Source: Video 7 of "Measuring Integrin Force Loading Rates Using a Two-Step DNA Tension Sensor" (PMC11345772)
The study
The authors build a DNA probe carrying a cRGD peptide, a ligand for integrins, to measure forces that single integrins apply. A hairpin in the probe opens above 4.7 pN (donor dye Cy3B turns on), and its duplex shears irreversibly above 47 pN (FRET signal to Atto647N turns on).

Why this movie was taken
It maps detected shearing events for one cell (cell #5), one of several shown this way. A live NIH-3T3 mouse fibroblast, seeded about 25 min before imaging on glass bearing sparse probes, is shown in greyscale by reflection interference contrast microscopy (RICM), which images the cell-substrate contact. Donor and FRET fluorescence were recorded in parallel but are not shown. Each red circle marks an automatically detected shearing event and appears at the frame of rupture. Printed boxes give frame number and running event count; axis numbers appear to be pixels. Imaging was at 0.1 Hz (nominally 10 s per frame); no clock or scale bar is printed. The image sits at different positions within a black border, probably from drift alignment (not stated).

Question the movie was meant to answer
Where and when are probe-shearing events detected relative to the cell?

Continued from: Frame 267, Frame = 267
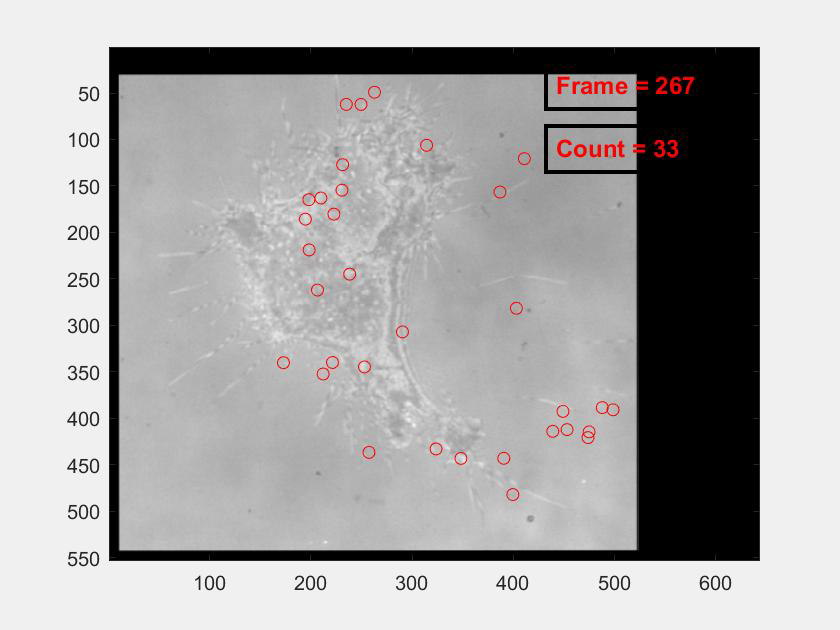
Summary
Integrins couple cRGD probes on the glass to the fibroblast's force-generating actomyosin, as known from other work. Probes shear when a bond is loaded past 47 pN. The cell starts well attached but unevenly spread, with no ruptures detected. By frame 10 (about 1.5 min, nominal) it has sheared one probe, and by frame 22 eighteen, mostly in the advancing lamella and the lobe at one trailing corner. It then migrates with its concave flank following and shears fewer probes, many of them at withdrawing corners and margins, reaching 26 at frame 56 (9 min). A cusp on the rear flank stays tied by a fine thread to one spot on the glass.

After frame 56 no rupture is added for about 17 min, until frame 158, while the front stalls and becomes scalloped and the thread grows into a tether with a spiky rear patch. Five more are recorded at frames 158–176 (26–29 min), one as the patch begins to detach. Two follow, at frames 202 and 216, at withdrawing edges. The cell's contact area, steady for several minutes before the release, falls by about 40% by frame 240 as the rear and tail retract, and the count stays at 33 through frame 267 (44 min).

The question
The movie answers it clearly for detected events, but only partly for integrin forces. Ruptures concentrate early and peripherally. Eighteen of 33 are present by frame 22, mainly behind the advancing margin and near the trailing lobe. Many later events favour corners and withdrawing edges (frames 26–56, 158–176, 202 and 216). The smooth rear arc and central body produce almost none; circles beneath the body at frames 89 and 191 are mostly older records the cell has moved over. Long silences follow frames 56 and 216. Fluorescence is not shown, so I cannot check the detections. Sparse probes, bleaching, probe depletion and probable acquisition pauses at several steps between frames 21 and 31 limit inferred rates; true elapsed times are probably somewhat longer than the nominal ones. Loading rates cannot be read here.

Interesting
Rupture fades while the cell keeps remodelling. Lower bond loads, matrix deposition, probe depletion or bleaching could each explain this. Two other cells filmed in the same study shear few probes (four in 400 frames, three in 200), mostly late in their movies, so long imaging alone does not silence the probes. The decline is clear; the cause is not. Following cells first imaged at later times after seeding, with cell-free bleaching controls and fibronectin staining, would separate the explanations.

A rupture at the rear patch is recorded at frame 175, in the same frame that the patch starts to leave the glass and the cusp to recoil, with the tether still attached. Three ruptures elsewhere precede it within three minutes. Rear detachment may load some bonds strongly, perhaps as contraction rises across the cell. I am fairly confident of the timing, but it is one event. Faster imaging with labelled paxillin, plus laser cutting of tethers or ROCK inhibition, would test it.

The rear forms concave arcs while ruptures occur at their corners. In other adherent cells, concave edges are lined by contractile actin arcs spanning adhesion sites, whose shape reflects line tension balanced by cortical tension [PMC8391736]. The geometry here is well supported; the cable is a guess. Imaging actin, myosin and paxillin on denser probes, then cutting the arc, would test whether corner load falls.

